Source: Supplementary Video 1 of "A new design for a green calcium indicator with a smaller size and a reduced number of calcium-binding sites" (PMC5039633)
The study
The authors engineer NTnC, a sensor made of the green fluorescent protein mNeonGreen with a calcium-binding part of toadfish troponin C inserted in it. They test it as purified protein, in cultured cells and neurons, and in the mouse brain, with GCaMP6s as the comparison sensor.

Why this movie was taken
It is part of the test of NTnC in a behaving animal. An adult male C57BL/6 mouse received AAV-CAG-NTnC in layer 2/3 of the left primary visual cortex, and a lens probe was implanted there. A head-mounted nVista HD miniature microscope recorded while the awake mouse was in a rectangular cage (24 × 29 cm). Left panel: NTnC signal in visual cortex, shown in green as relative fluorescence change (ΔF/F), recorded at 20 Hz. Right panel: synchronised camera view of the mouse. The session lasted 5 min; the time span of this file is not stated, and no clock or scale bar is visible in the frames supplied.

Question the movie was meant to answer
Can NTnC report calcium signals of cortical neurons in a freely moving mouse, and if so, how does the fluorescence change in space and time?

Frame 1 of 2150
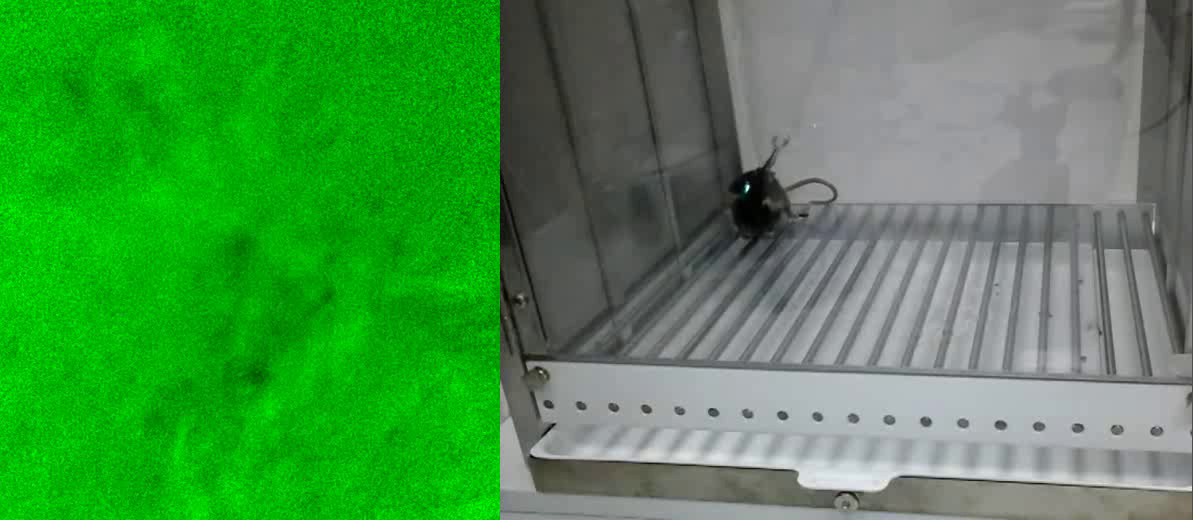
Layer 2/3 neurons of the left primary visual cortex carry NTnC here, in a mouse free to move while a head-mounted microscope looks through an implanted lens probe. When these neurons fire, voltage-gated channels admit calcium, which binds the sensor's troponin C domain and alters the mNeonGreen chromophore's surroundings. From published characterisation, NTnC is an inverted sensor: calcium binding dims it, unlike GCaMP6s. If the ΔF/F display keeps its native sign, active cells should darken and recover as calcium is pumped out. The CAG promoter is not neuron-specific, so some glia may also contribute. The experiment asks whether such transients can be resolved during natural behaviour, when vision, locomotion and arousal all drive this cortex.

At this moment the mouse is at the far corner of the cage beside the side wall, the scope's excitation light visible on its head. The cortex shows a mostly even, grainy signal with several blurred, roughly soma-like dark patches, the clearest two near the middle of the field, and faint brighter streaks. The dark patches could be neurons with raised calcium, but blood vessels or tissue displacement against the ΔF/F baseline could look similar. One frame cannot separate these; reversible dimming at fixed cell positions would favour calcium.

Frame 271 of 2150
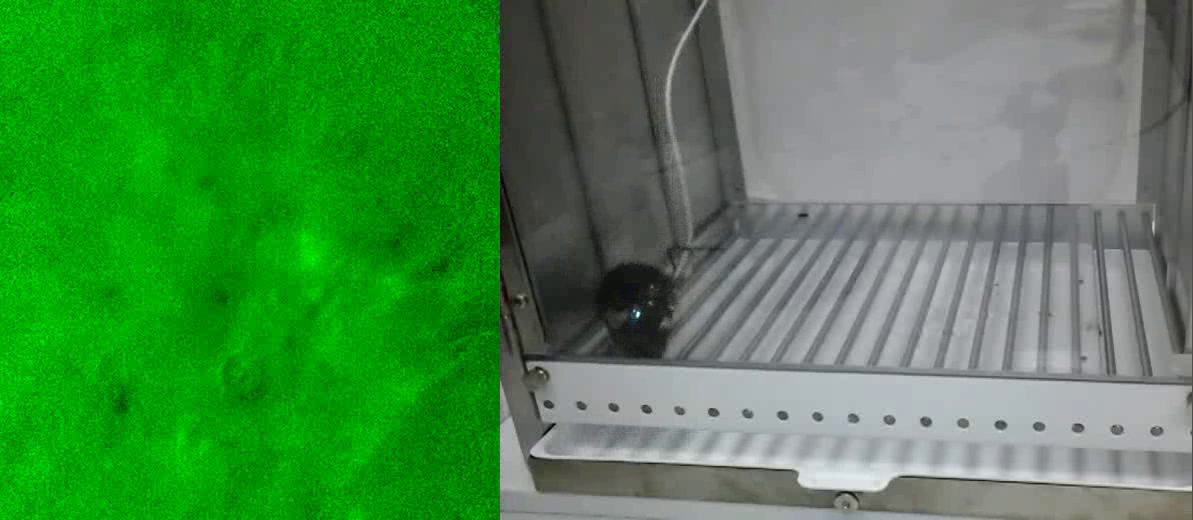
Individual layer 2/3 cells now show changes that fit neuronal calcium transients. The strongest comes early: a soma-sized site in the upper field darkens over frames 17–33, stays dark to about 81 and has largely recovered by 105. A second spot, above the centre, darkens between 133 and 145, stays in place and has mostly faded by the current frame. Two dark patches seen near the middle at the start have also faded, while a new one has appeared toward the lower left from about 250. Reversible dimming at a fixed place, quicker to arrive than to leave, is what inverted NTnC should give as calcium enters during firing and is then cleared, so this favours the calcium reading.

A broader patch right of centre brightens between 121 and 137 and is still bright at the current frame. With native sign that means less bound calcium than baseline, but blood-volume change or focus shift is also plausible. The curved paired streaks and persistent ring are probably vessel edges or optical shadows displaced by brain motion.

The mouse stays in the far corner until about frame 181, then moves along the wall to the near corner; no link between this move and particular cells is established.

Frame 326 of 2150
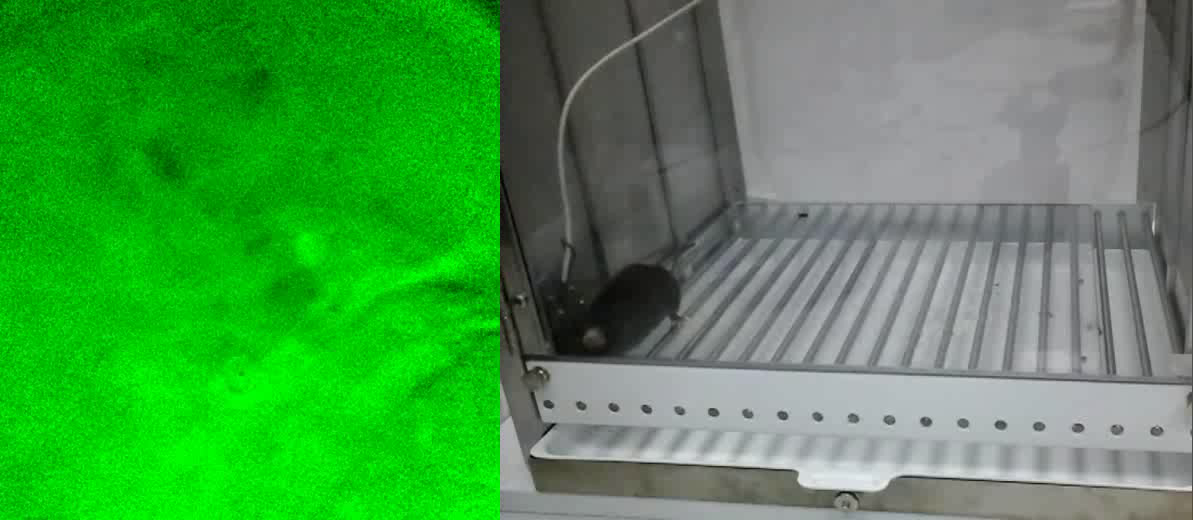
A different set of layer 2/3 cells probably takes over the calcium signal as the mouse explores the wall and corner. The dark patches at the lower left and just left of centre persist through frame 280 and are largely gone by 289. In the upper left a site darkens between 293 and 309 and is still dark at 326, and another darkens just below the bright spot between 309 and 321. With inverted NTnC, this turnover fits calcium clearing from some cells while entering others.

A further dark patch, high in the field, is poor evidence for a cell: it deepens at 297–309 and at 325 and pales at 313, in step with the shifting streaks, so displaced tissue explains it better.

The mouse lifts its head against the side wall around 289–308, then lowers it into the near corner. Meanwhile the paired curved streaks sharpen and the lower field brightens unevenly. Such coordinated change across tissue is more likely brain displacement, focus shift or blood-volume change than synchronous calcium loss. The compact bright spot nearly vanishes at 299 and returns by 317, so its signal may also be motion-sensitive. The overlap with movement leaves even the new dark sites provisional, and does not show that rearing drove them.

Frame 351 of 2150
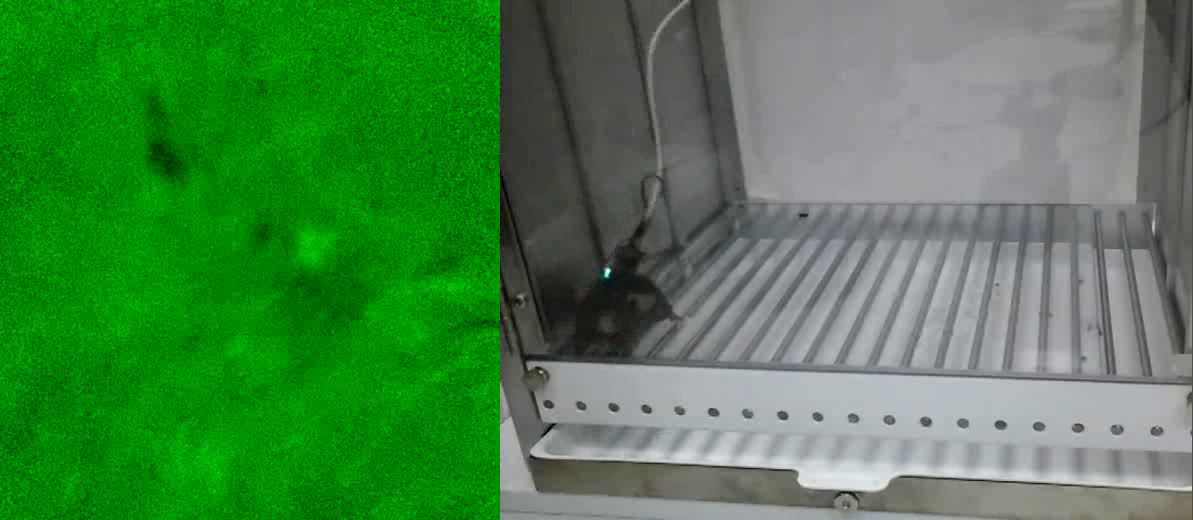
One layer 2/3 cell in the upper left of the cortical field probably keeps its calcium raised while the tissue signal around it shifts. Its dark patch stays in place from frame 326, survives the loss of the streaks at 343, and is darker at 351, when a narrow extension has appeared above it. That persistence strengthens the calcium reading for inverted NTnC. The extension could be a neighbouring cell becoming active or a process, which this blurred widefield view cannot decide. A small spot beside the bright one also darkens by 351, consistent with calcium entering another cell. The higher dark patch pales by 343 exactly as the streaks do, so its loss is more likely tissue shifting back than calcium clearing.

The mouse keeps its head in the corner until about 339, then turns, and its scope light comes into view. The streaks and ring nearly vanish at 343 and the whole field dims by 351. Brain displacement explains the streaks; the dimming could be focus, blood volume or a neuropil contribution rather than calcium entry everywhere. The bright spot outlasts the streaks, so motion alone may not explain it.

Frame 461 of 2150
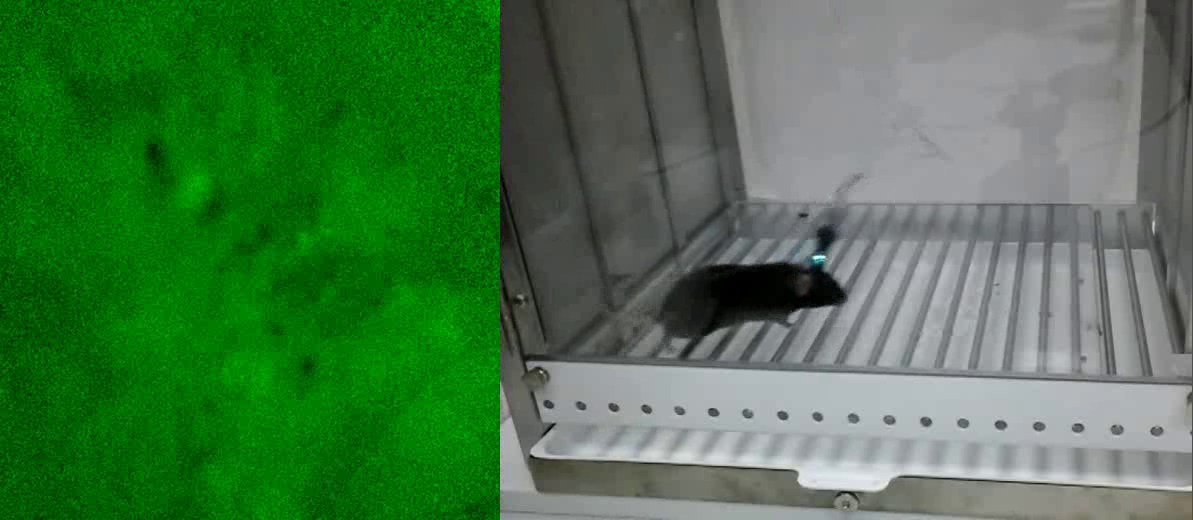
One layer 2/3 cell below the centre of the field probably goes through a complete calcium transient. Its compact dark spot appears between frames 393 and 409, is deepest near 417 and then pales steadily, about half recovered by the early 440s and faint by 461, always at the same place. The surrounding tissue brightens and then dims over these frames without matching that course. Fast onset with slower recovery at one soma-sized site is what inverted NTnC should show as a burst of firing admits calcium, which is then buffered and pumped out, and a focus or blood-volume shift should not pick out one cell. The upper-left cell, dark at 351, eases slightly at 369, darkens again with several neighbours at 388, is nearly lost by 443 and returns at 461. That recurrence fits repeated calcium entry and clearance, but the movement overlap keeps it provisional.

The mouse turns in the corner, then heads out across the floor by 461 as the whole field darkens from 443. In other mouse studies, visual responses of V1 pyramidal neurons increase during locomotion [PMC5030095], so neuropil calcium could contribute. But similar dimming occurred at 351 in the corner, so displacement or haemodynamics remain likely.

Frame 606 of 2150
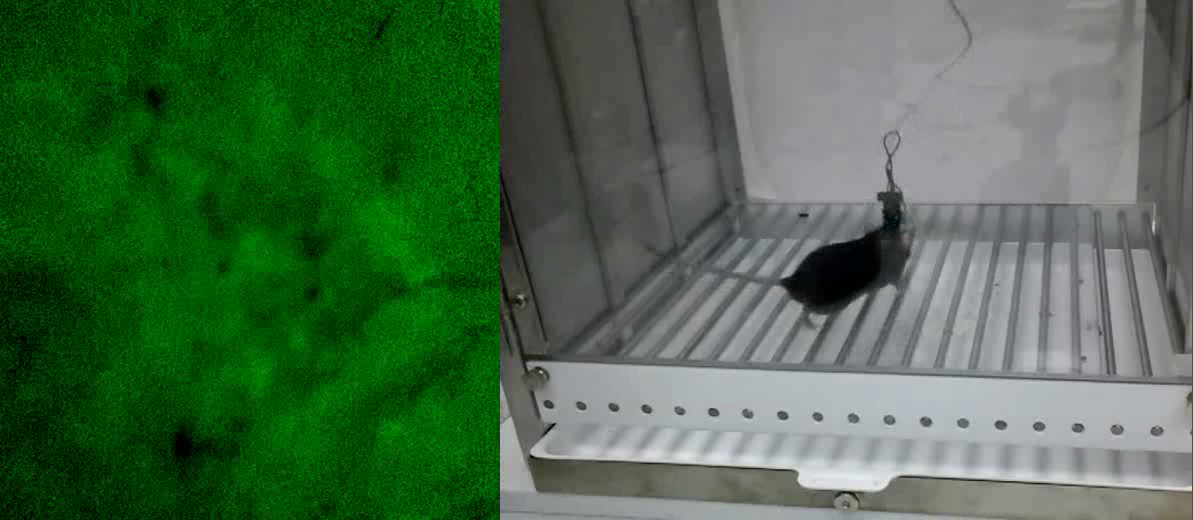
A layer 2/3 site right of centre probably takes up calcium abruptly as the mouse sets out across the floor. The spot that had been bright since early in the movie is neutral at 465, strongly dark at 469 and remains darker than its surroundings to 606. It persists while the tissue around it first dims and then brightens by 509, so a field-wide change does not explain it; inverted NTnC should darken this way when a quiet cell, or a tight group, becomes active and stays active.

In the lower left, a dark spot is already present at 485, is compact by 533 and deepest at 557–581, and survives both brightening (558) and the return of the streaks and ring (582). The cell just beside it is dark at 509, matches it at 558 and is faint by 582. Tissue displacement should shift such close neighbours together, so their differing time courses support separate calcium entry and clearance.

The cell below centre seen at 461 is lost by 509, finishing its recovery. The upper-left spot at 485 and 606 lies above the one at 461, so that area probably holds at least two cells.

The mouse crosses to the front wall, lingers there until about 558, then turns away. The lower-left response spans both phases, so no single movement explains it.

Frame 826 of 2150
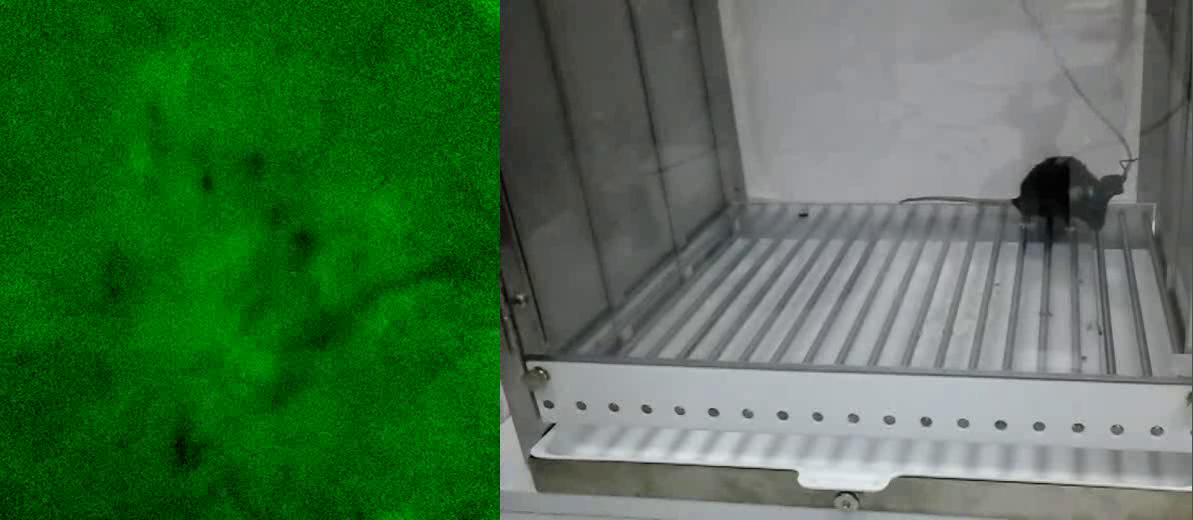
Several layer 2/3 cells probably take up calcium nearly together as the mouse turns from the front wall, then clear it as the mouse settles in the far right corner. Two upper-left sites and one right of centre darken between about 593 and 617 and are mostly recovered by 679, although the streaks shift back and forth meanwhile. Two cells near the left side follow separately, the upper darkening between 673 and 681 and the lower between 705 and 713. Another, lower right of the upper-left group, is dark by 789 and still dark at 826. These courses fit inverted NTnC reporting turnover among active neurons.

The longer-lasting site right of centre stays dark to 745, turns bright within one step between 753 and 757, and is dark again by 809. NTnC should release calcium more slowly than that brightening, so tissue shift, blood volume or video compression may contribute. Below it, a compact spot stays dark through 716 and pales by 797–817.

The ring and curved streaks sharpen at 643, 716 and 789, when the mouse reaches forward or lowers its head, and weaken at 679, 753 and 826, when it is hunched. This repeated pairing favours brain displacement over calcium as their cause.

The lower-left spot stays dark throughout and elongates when the streaks appear, so repeated firing could sustain it, but a vessel shadow could too.

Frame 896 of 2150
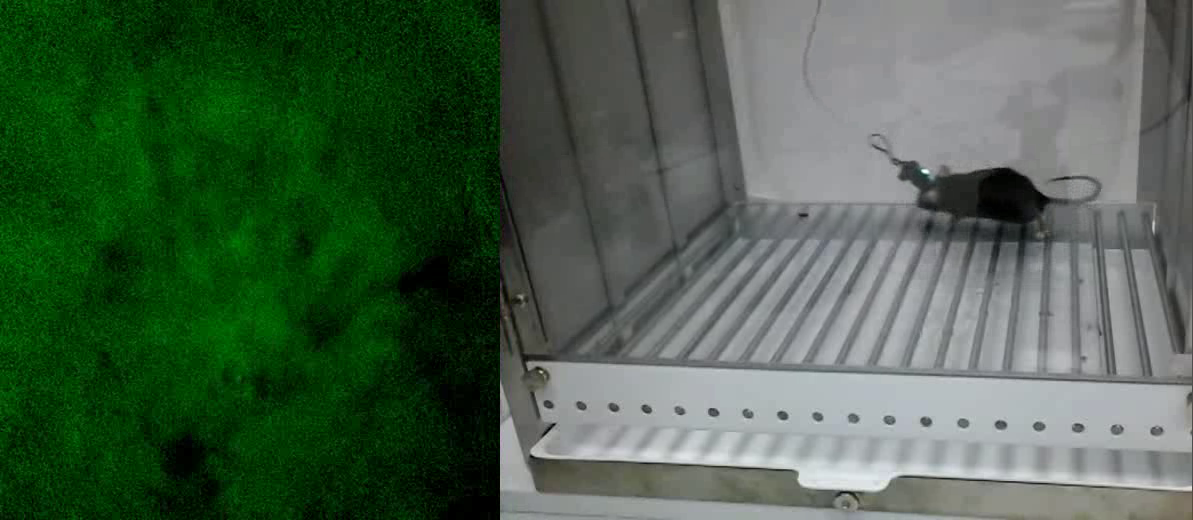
Several layer 2/3 cells left of centre probably take up calcium as the mouse leaves the corner. One cell, left of the ring and above it, darkens between 849 and 865 while the head is lowered, and is fading by 896. An upper-left cell darkens at 873–881 as the mouse begins to turn, and is already weaker by 889. Two more, at the left, darken together between 885 and 889, as it starts to walk along the far wall. The streaks barely shift between 881 and 889, so displacement does not readily explain these onsets, which fit firing-driven entry reported by inverted NTnC; the link with setting off is so far one coincidence.

Right of centre, a spot that is already dark at 826 deepens only modestly around 849–873 and remains dark at 896, so it shows continued rather than completed activity. Meanwhile another pair of upper-left cells, still dark at 849, loses contrast by 873, so the groups do not follow one shared signal.

The whole field brightens at 838 although the mouse barely moves, so visible posture cannot explain every tissue-wide change; blood volume, subtle displacement or lower neuropil calcium could. The streaks run nearly straight with the head lowered, then tilt during the turn, as displaced tissue would. At 896 the right margin darkens broadly, more likely displacement or blood volume than one cell's calcium.

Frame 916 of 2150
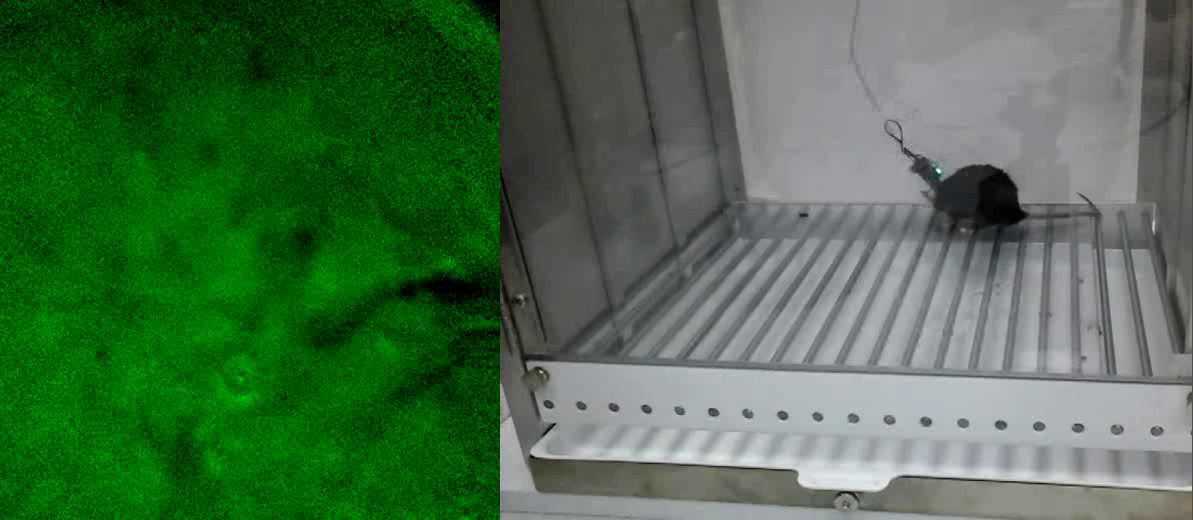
Layer 2/3 cells at the left of the field probably begin clearing calcium as the mouse stops walking and gathers itself beside the far wall. The patch left of centre, dark at 896 and 903, is weaker by 909–913, and the spot to its right, which darkened with it, is also paler than at its onset. Recovery that starts within a few tens of frames fits calcium extrusion reported by inverted NTnC. The site right of centre does not join them: it darkens slightly by 905 and is still dark at 916, so close regions of the same cortex follow separate courses.

The recovery is not clean evidence, however, because the whole field brightens from 909 while the ring sharpens, so a focus or displacement shift could pale several spots together. The lower-left spot, strong through 903, becomes narrower and blurred by 916 but is still present, and its change in shape with the ring points to displacement rather than clearance. A small spot at the left stays distinct throughout, so that shift does not erase every site. The right-margin darkening resolves into a curved band that runs inward to a dark bend below the site right of centre, more like a vessel than a cell. The ring sharpening in a hunched mouse breaks the posture pairing I proposed earlier.

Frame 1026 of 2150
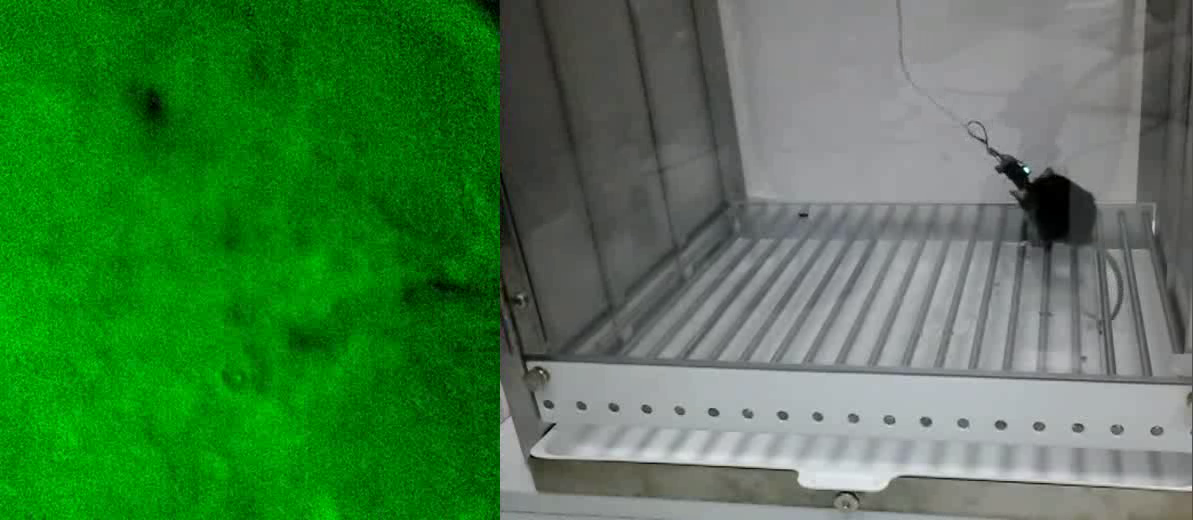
A layer 2/3 cell in the upper left of the field probably takes up calcium as the mouse comes down from a rear. Its site darkens slightly from about 997 to 1017, then more than doubles in contrast by 1025 to a compact, strongly dark spot, while the field around it is bright. A tissue-wide shift would not easily darken one soma-sized place so strongly, so this is a good candidate for an inverted NTnC response, though its recovery is still to be seen. The two weaker dark sites seen at 989 lie below and above it.

The site right of centre, faint at 934, is darker at 971–993 and faint again by 1009. That could be another round of calcium entry and clearance, but the streaks are at their most displaced over the same frames, so it is weak evidence.

The mouse stands fully against the wall from 953 to about 1001, then lowers itself. The band and ring stay sharp throughout this stance, yet the field goes from bright at 953 to dark at 971. Posture and displacement alone therefore do not set tissue brightness; blood volume or arousal-related neuropil calcium could contribute.

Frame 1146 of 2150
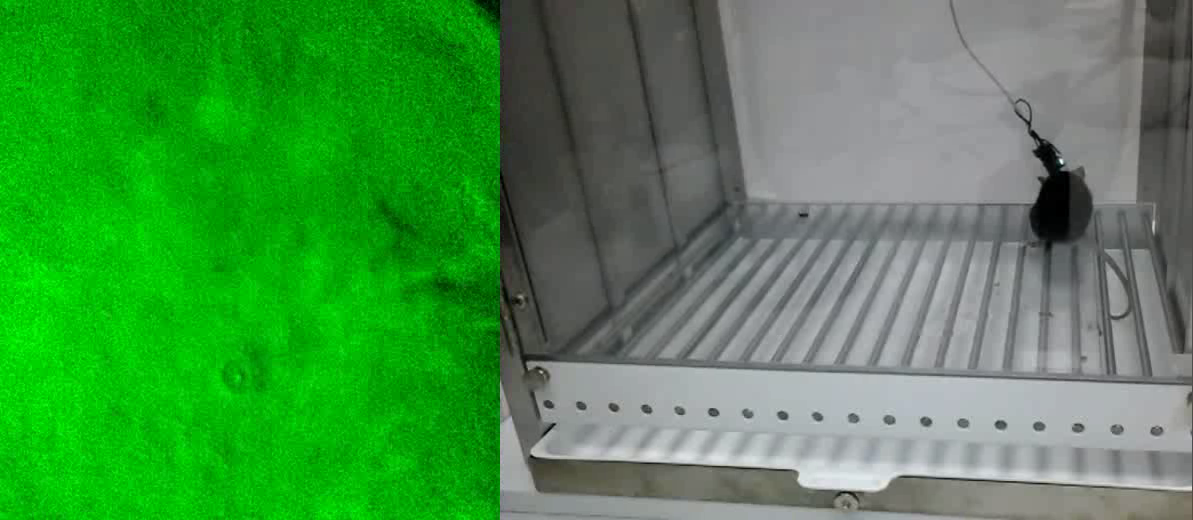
The upper-left layer 2/3 cell probably clears part of the calcium it took up at 1026. Its dark spot is strongest to about 1029 and loses roughly half its contrast by 1066, then recovers little further and is still visible at 1146. An abrupt onset, quick partial return and long remainder fit a burst of entry followed by extrusion; purified NTnC itself lets go of calcium in two phases, one fast and one slow [PMC5812234]. Renewed firing could also hold the late part down. Most of this decay comes while the mouse barely moves, which makes head motion a weaker explanation.

The dark patch below and right of centre at 1026–1066 lies on the inward bend of the vessel-like band, so it is more likely vessel than cell. A smaller spot above it is darkest at 1046 and weaker by 1066, and remains a possible cell.

The streaks return only at 1086, as the mouse reaches sideways before turning to the far wall, again suggesting brain displacement. By 1146 most of the field brightens with little posture change; blood volume, focus or reduced neuropil calcium could explain it. The branched dark marks at the right margin persist, as vessels would.

